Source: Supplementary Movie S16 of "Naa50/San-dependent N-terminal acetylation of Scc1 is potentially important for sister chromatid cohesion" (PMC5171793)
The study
The authors use fly genetics, biochemistry and live imaging of Drosophila S2 cells to ask what Naa50/San does in mitosis and whether it acts through the cohesin subunit Scc1.

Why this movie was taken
It is one of a set in which control or san RNAi cells carry an empty plasmid, wild-type Scc1 or a mutant Scc1. Here the cells were treated with san RNAi for 96 h and transfected with Scc1MP, whose second residue is changed to proline, a change known to block N-terminal acetylation. The cells stably express GFP-Histone H2B (chromosomes) and mCherry-α-tubulin (microtubules). Three panels: left, tubulin in grey; middle, H2B in grey; right, merge with H2B green and tubulin red. Maximum projections of 5 planes 0.8 µm apart, one every 30 s; the printed clock (h:min:s) runs from 00:00:00 to 01:46:00. An arrowhead added by the authors may appear. No scale is given for the movie.

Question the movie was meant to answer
How do the chromosomes and the microtubules behave over time in a mitotic cell with this treatment?

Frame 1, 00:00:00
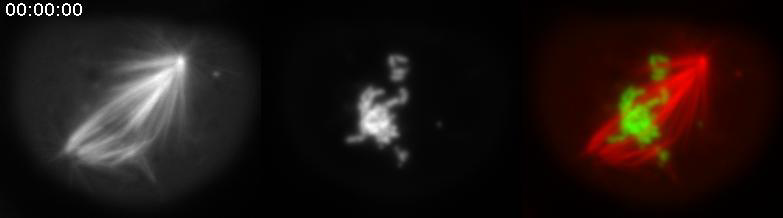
This S2 cell is in mitosis with a bipolar spindle, but its chromosomes have not formed a metaphase plate. Normally, cohesin, closed by its Scc1 subunit, holds sister chromatids together so that their kinetochores can attach to opposite poles and come under tension. The spindle checkpoint delays anaphase until kinetochores are attached; separase then cleaves Scc1 and the sisters part. San adds acetyl groups to protein N-termini. Here it is depleted, and the cell was transfected with an Scc1 that cannot be acetylated there, so the movie asks whether this Scc1 can support cohesion and timely division without San.

mCherry-tubulin shows thick microtubule bundles spanning the spindle. They converge on one sharp pole with astral microtubules, while the opposite pole is broader and some fibres splay out beside it. H2B marks condensed chromosomes, most of them in an irregular central clump with protruding arms. A few lie apart, some off the spindle's flank toward the sharp pole and a small piece on the other side.

This fits prometaphase, with chromosomes still congressing, but also a cell that has already lost cohesion and scattered its chromatids. One frame cannot separate these, nor show whether the isolated bodies are paired sisters or single chromatids, and how long the cell has been in mitosis is unknown.

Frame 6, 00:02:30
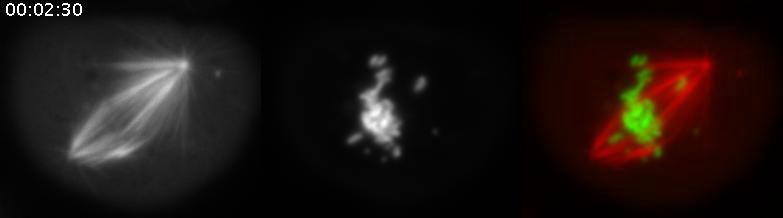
The chromosomes are moving individually rather than parting together, so this is not an ordinary anaphase: the spindle keeps about the same length and most H2B stays in the central clump. One chromosome body at the clump's edge comes free within the first 30 s and travels along the spindle fibres toward the sharp pole, probably pulled by a kinetochore attached to that pole alone. Meanwhile, the flank chromosomes move the opposite way, away from that pole, as the microtubule bundle reaching toward them becomes more distinct; by 2:30 they nearly form a chain with the clump. On the broad-pole side, a small body separates and tiny fragments appear.

Simultaneous movement both ways fits late congression, but also single chromatids that lack a sister to balance the pull. The small bodies make the second reading somewhat more likely, without proving it. The broad pole also tightens as its splayed fibres draw in, so the spindle is still focusing its microtubules.

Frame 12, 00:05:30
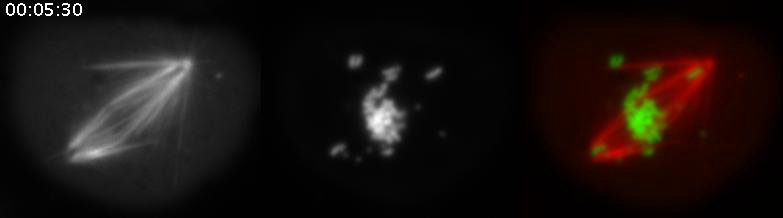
Chromosomes are now drifting toward both poles one at a time while the main mass stays put, which makes premature loss of sister cohesion more likely than late congression. The body already heading for the sharp pole creeps further along its fibres, and another, on the opposite side of the clump, moves steadily until it reaches the broad pole. Each is probably pulled by a kinetochore fibre from one pole, with no sister attached to the other pole to resist. Still, a mono-oriented sister pair could move this way too.

The flank chain breaks by about 4:00, so its near-alignment was not lasting congression. Its outermost member, two-lobed and possibly still a sister pair, keeps moving away from the sharp pole at the end of the microtubule bundle, perhaps pushed by growing microtubules or chromokinesins.

The spindle barely lengthens and the clump does not divide into two sets, so anaphase is still not visible. The broad pole's fibres have converged further.

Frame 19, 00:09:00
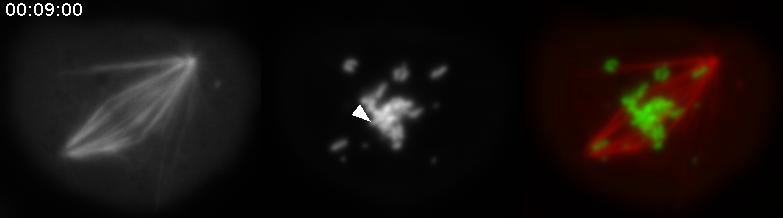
The central chromosome mass is loosening: it stays compact until about 7:00, then opens within a minute into separate arms. By 9:00 it spreads across the spindle, with one limb reaching toward the sharp pole. Sisters in the mass may be starting to lose cohesion, but individual chromosomes shifting as their attachments change could do the same. No two sets move apart, so this is not a normal anaphase. The authors' arrowhead, which their legend says labels a single chromatid, now points to the clump's broad-pole side, where that chromatid is not yet distinct from its neighbours.

The inner flank chromosome, which had joined the chain with the clump, now stands apart and resolves into two parallel lobes, and the outer flank chromosome also keeps two lobes. Both look like sister pairs still held together, which weakens my earlier lean toward general cohesion loss. The rods near the two poles, including the one freed from the clump at the start, barely move and stay undivided; they could be single chromatids or pairs seen edge-on.

Tubulin shows the broad pole now sharply focused. The spindle has begun a slow stretch, to about 7% longer than at the start, far too little and too gradual to be anaphase elongation.

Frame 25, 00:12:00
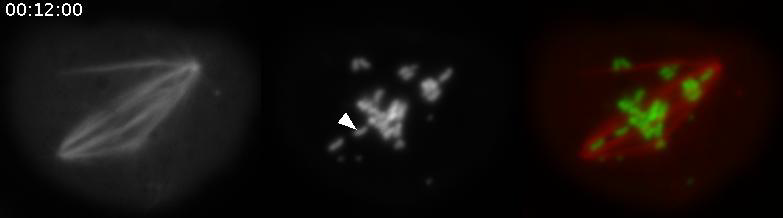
The central mass is now losing chromosomes toward both poles, one after another and in unequal pieces, rather than splitting into two matching sets. The limb facing the sharp pole rounds into a multi-lobed, ring-like body, stays joined by a narrowing bridge until about 10:30, then breaks free by about 11:00 and nears the rod already close to that pole. It is too large for a lone chromatid, so it is probably a still-paired chromosome, or several, pulled by unbalanced kinetochore fibres.

On the other side, a slim rod is drawn out of the mass toward the broad pole and is almost detached by 12:00. The arrowhead follows it, so this is what the authors call a single chromatid. Its thin, dim H2B signal agrees, though its sister cannot be identified in the frames. Cohesion may therefore be failing unevenly, while the outer flank chromosome opens into two spread but still joined lobes.

The spindle stays bipolar and is now about a tenth longer than at the start. That gentle stretch is shared by the whole spindle, so pulling on individual chromosomes explains these movements better than anaphase elongation.

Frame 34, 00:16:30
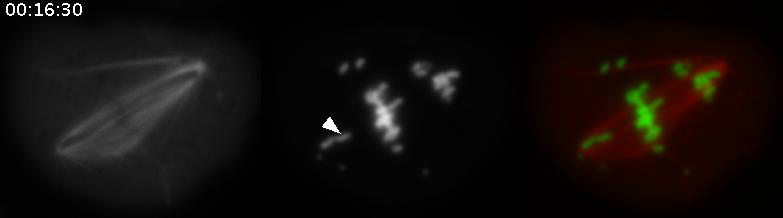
Sister cohesion now appears to fail in the flank chromosome while the central mass organises into something like a metaphase plate. The chromosome's two joined lobes become parallel by 13:30, show a gap at 15:00 and are two similar-sized bodies by 16:30. They lie beside the spindle, near a microtubule bundle from the sharp pole and with no visible fibres to the other, so they were probably released by lost cohesion rather than pulled apart from both poles. This restores the reading I weakened at 9:00, at least for this chromosome.

The arrowed rod is free by 13:00 and lines up end to end with the rod near the broad pole, then advances little, as expected of a single chromatid held by one pole. The remaining mass narrows into a bar across the spindle, so many of its chromosomes are probably still paired and bi-oriented. Another slim rod extends from it toward the sharp pole by 16:00, still touching at 16:30. The bar does not split, so cohesion loss looks piecemeal rather than a synchronous, separase-driven anaphase.

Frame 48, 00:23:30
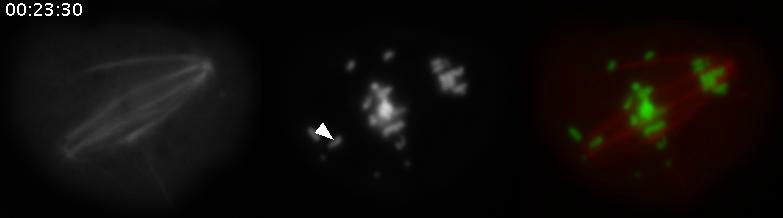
The central chromosomes cannot hold the plate-like bar, so that arrangement was transient and now gives less support for stable bi-orientation than I suggested at 16:30. From about 20:00 the bar breaks up along its edges, and by 23:30 separate H2B rods, several lying along the spindle axis, surround a bright core. Progressive cohesion loss would explain this, although paired chromosomes changing attachments could look similar. The slim rod reaching toward the sharp pole shortens back toward the mass by 19:00 rather than escaping.

The flank chromatids continue to part, one shifting toward the sharp-pole side while the other stays near its microtubule bundle, strengthening the case for lost cohesion there. The two rods near the broad pole hinge into a V by 19:00 and then separate, so they were independent bodies. The outer one swings off the spindle axis, while the arrowed rod creeps poleward.

The spindle stays bipolar with nearly constant length, so ordinary anaphase remains absent. Its dimmer tubulin could be bleaching.

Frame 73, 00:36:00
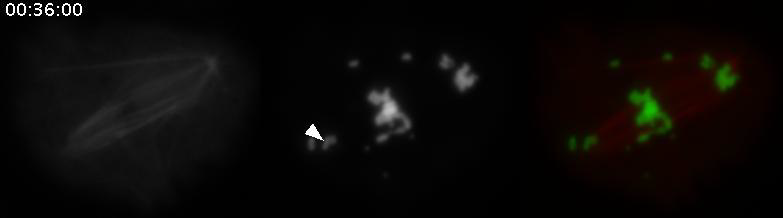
The central mass keeps losing chromosomes singly, without an anaphase. By 25:30 a small body has left its broad-pole side, by 27:30 it is near the arrowed rod, and by about 32:00 the two touch end to end. This one-way travel fits a single chromatid held by one pole. Traffic also runs inward: a hook-shaped piece beside the mass rejoins it by 30:00, and its loose rods gather into a more compact body with a curved loop that persists to 36:00. Chromosomes there are probably still changing attachments, so the loosening at 23:30 was not lasting dispersal.

The separated flank chromatids move further apart, one going slowly toward the sharp pole while its sister's position barely changes. The bundle beside them, which already reached across the cell, loses its bow and straightens. The sharp-pole group draws closer to its pole.

The spindle continues its slow stretch and is now nearly a fifth longer than at the start, gained over 36 minutes. In this S2 line, control anaphase separates two sets within a few minutes, so this creep is not anaphase; probably outward sliding and motor forces meet less resistance as fewer sister pairs link the two half-spindles. Poorly attached or tensionless kinetochores probably keep the checkpoint active. The broad pole looks less focused, though fading tubulin makes this uncertain.

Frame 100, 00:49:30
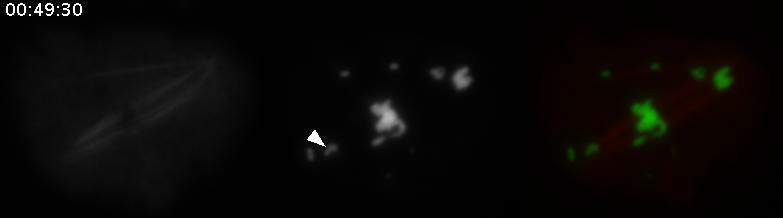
The cell stays arrested for another 13 minutes, with the scattered chromosomes now almost static while the spindle around them thins. The microtubules draw in from a broad fusiform array to slender bundles converging on the central mass from both poles, and the half-spindle toward the sharp pole loses more than a third of its width. Pole-to-pole length holds, so the bundles that remain, probably kinetochore fibres, still keep the poles apart while other spindle microtubules are lost or gathered in.

H2B remains condensed, and the central mass keeps its bright core and curved loop, becoming only slightly more compact. No further chromosome clearly leaves it, so the piecemeal loss has paused. The chromosomes have probably settled where their current attachments leave them, while unattached or tensionless kinetochores sustain the checkpoint. Slowing from phototoxicity is also possible.

The arrowed rod and its end-to-end partner persist as a bent pair near the broad pole, beside the outer rod; none returns to the centre, consistent with attachment to one pole only. The flank chromatids stop separating and slide together slightly away from the sharp pole. The smaller body near the sharp pole swings around its larger neighbour without joining it.

Tubulin fades in spindle and cytoplasm together, so the dimming itself is mostly bleaching.

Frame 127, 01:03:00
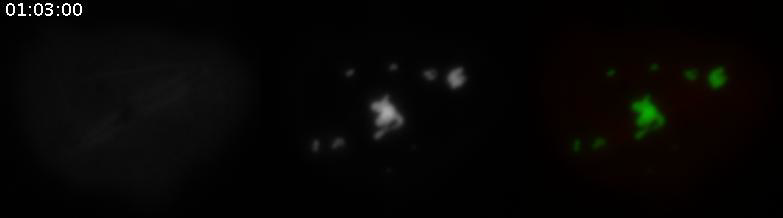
The spindle is now coming apart. For most of this interval its bundles stay traceable and fade in step with the cytoplasm, as bleaching would make them. From about 1:00:00, however, fibre contrast falls quickly, to about half by 1:03:00, while cytoplasmic tubulin dims by only about a tenth and H2B outlines stay sharp. Bleaching or defocus would not remove fibres selectively, so microtubules are probably depolymerising.

The chromosomes respond as expected if their fibres are giving way. The rods near the broad pole and the chromosomes near the sharp pole creep inward, bringing the two groups about 9% closer while the central mass barely moves; the approach is slow until 1:00:00 and then speeds up as the fibres disappear. Why the spindle fails is unknown: light damage or general decline during a long arrest could each do it.

The flank chromatids also come slightly closer but stay well apart, so this is not restored cohesion. No chromosome leaves or joins the mass, which becomes only a little more compact. The cell shows neither anaphase nor decondensation, so there is no sign of mitotic exit, consistent with continued checkpoint activity from kinetochores that are losing their microtubules.

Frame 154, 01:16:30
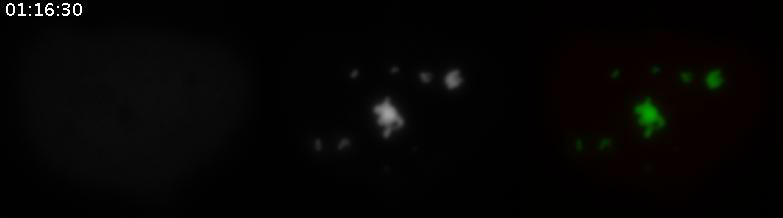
The cell finishes losing its spindle within the first few minutes and then becomes nearly motionless, still arrested with condensed, scattered chromosomes. The last fibres blur into a haze beside the mass by about 1:04:30 and are gone by about 1:06:00, while cytoplasmic tubulin declines only slowly, so this is disassembly rather than fading alone.

The chromosomes near the two poles come another 6% closer together and stop just as the fibres vanish; their spacing then stays the same to 1:16:30. This coincidence suggests that the spindle had been holding the groups apart, and that once it goes they relax inward and nothing pulls them further. The central mass loses and gains no chromosomes; its protruding arm swings gradually inward and the mass rounds up slightly, as expected if tension on it is released.

Without poleward separation or decondensation there is still no sign of mitotic exit. The separated flank chromatids have not rejoined, as expected if their cohesion is permanently lost. Kinetochores without microtubules would keep the checkpoint active, which is the likely cause of the continued arrest, but light damage is an increasingly plausible contributor.

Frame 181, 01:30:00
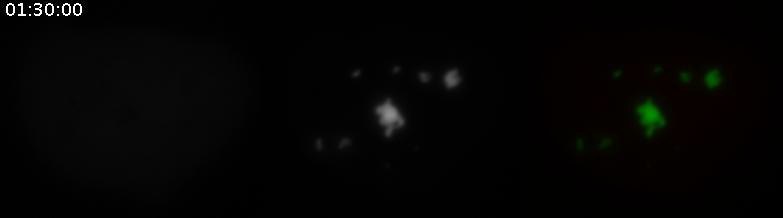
The cell has become almost motionless: over another 13 minutes no chromosome leaves or joins the central mass, and the scattered chromatids keep their spacing to within about 1%. Dynamic microtubules and motors normally keep attached chromosomes jostling, so this stillness is what a cell without a working spindle should show. Tubulin agrees, showing only faint cytoplasmic signal and no fibres.

H2B dims on all bodies while their outlines, including the mass's protruding arms, stay the same, so this is bleaching rather than decondensation. The cell still shows neither anaphase nor mitotic exit, and the parted flank chromatids remain apart. Unattached kinetochores would sustain a checkpoint arrest, but a light-damaged cell that can no longer progress explains this late stage about as well. The earlier piecemeal scattering remains the stronger evidence for failed cohesion.

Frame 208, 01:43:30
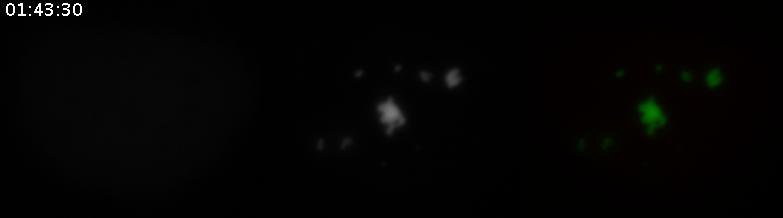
The cell has stopped rearranging its chromosomes. Over another 13 minutes the central mass, the scattered chromatids and the groups near the two poles keep their mutual distances, shifting together only slightly, as drift of the whole cell would do. No spindle force visibly moves any chromosome, consistent with the spindle's earlier loss. H2B dims further, but the mass keeps its protruding arms and the parted flank chromatids stay apart, so the chromosomes remain condensed, with no anaphase or mitotic exit after more than 100 minutes.

Missing microtubules account for the frozen chromosomes, and unattached kinetochores could hold the checkpoint on; light damage may lie behind both the lost spindle and the failure to exit. The early one-by-one scattering and flank-chromatid separation remain the best evidence for failed cohesion. They fit an Scc1MP that cannot support cohesion without San, but this cell alone cannot tell a failed rescue from harm done by Scc1MP itself.

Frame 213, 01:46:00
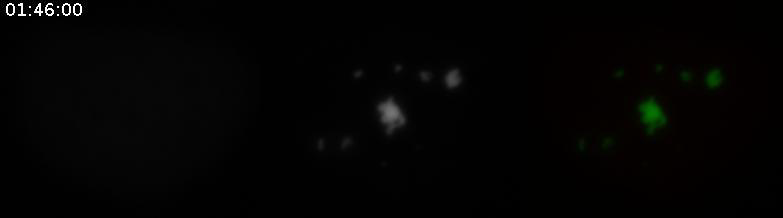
The cell ends the movie still arrested in mitosis: over the last two and a half minutes no chromosome moves measurably, and the H2B-marked mass, the groups near the two poles and the parted flank chromatids keep their shapes and spacing. Chromosomes stay condensed to the end, so the cell never enters a synchronous anaphase or exits mitosis within 106 minutes. Tubulin shows no spindle, as since its fibres disappeared shortly after the first hour.

Across the movie, the informative biology came in the first half hour or so, when a bipolar spindle was visible and chromosomes left the mass singly and one flank pair came apart. That sequence probably reflects sister cohesion failing piecemeal while the checkpoint held the cell in mitosis. The later stillness follows from spindle loss and says little about Scc1MP, because light damage or the long arrest itself could have destroyed the spindle.

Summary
Cohesin normally holds sister chromatids together so that they can attach to both poles, align under tension and separate synchronously once the checkpoint is satisfied. This mitotic S2 cell had a bipolar spindle but no stable metaphase plate. From 00:00 to 12:00, chromosome bodies left the central mass singly, some toward each pole. A two-lobed flank chromosome moved away from the sharp pole, and by 16:30 its lobes had become two separate bodies. The mass then narrowed into a plate-like bar, which broke up by 23:30. Another body left by 25:30, and loose rods also rejoined the mass, so attachments probably kept changing. The spindle stretched slowly, by nearly a fifth over 36 min, then thinned without shortening to 49:30. Between about 1:00:00 and 1:06:00 its fibres vanished while cytoplasmic tubulin dimmed little, and the pole-side chromosomes moved inward together, then stopped: the spindle had probably disassembled. Chromosomes stayed condensed to 1:46:00, without anaphase or visible exit. The likeliest account is piecemeal cohesion loss during a checkpoint-sustained arrest, followed by spindle collapse of unknown cause.

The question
Chromosomes scatter individually along a persistent bipolar spindle, fail to hold a plate and never separate as two sets (09:00, 12:00, 23:30, 36:00). The flank pair's separation (13:30–16:30) is the best evidence for lost cohesion; one-way movement of slim rods, one of which the authors label a single chromatid, supports it, but some other bodies remained apparently paired. Microtubules focus the initially broad pole by 09:00, lengthen the spindle slowly, and are lost soon after the first hour. In the companion movies, a san RNAi cell given wild-type Scc1 aligns its chromosomes and divides (anaphase at about 34–36 min), while a san RNAi cell with empty plasmid scatters them. So this cell fits an Scc1MP that cannot replace San's function. However, a control RNAi cell with Scc1MP also scatters its chromosomes and never divides, although the wild-type Scc1 control divides. Scc1MP may therefore be harmful even with San present, so this movie does not separate failed rescue from a dominant effect. There is one cell per condition and no readout of Scc1MP level. Cohesion fatigue is a further alternative: in human cells, long metaphase arrest alone scatters chromatids unevenly and the checkpoint then holds the cell in mitosis (PMC3149067). This cell's time in mitosis before filming is unknown.

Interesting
1. The flank sisters part beside the spindle, near a bundle from one pole and with no visible fibres from the other. Cohesion may be lost without bipolar pulling, which would argue against fatigue for this pair. Moderately sure; faint fibres could be missed. Test: image kinetochores and brighter tubulin in 3D, and repeat with microtubules depolymerised.

2. The spindle disassembles within about 6 min after an hour of arrest. The control RNAi cell with Scc1MP also loses its fibres, more gradually, by about 50 min. This could be light damage or a consequence of prolonged arrest with scattered chromatids. The loss is fairly sure, the cause a guess. Test: film arrested cells at lower light or longer intervals, and film cells arrested with cohesion intact under the same light.

3. The spindle poles differ: one begins sharp with astral microtubules, the other broad, focusing within 9 min. The second pole may lack a centrosome and be gathered by minus-end motors. The asymmetry is clear, its cause a guess, and it may be unrelated to San. Test: label centrosomes, compare with control cells and deplete Ncd or dynein.

4. Tiny H2B bodies lie away from the mass, one from the start and others by about 2:30, each with less than a tenth of the signal of a flank chromatid. They could be chromatids of the small fourth chromosome, or fragments. Low confidence. Test: fourth-chromosome FISH with a centromere (CID) label; fragments without centromeres would lack CID.

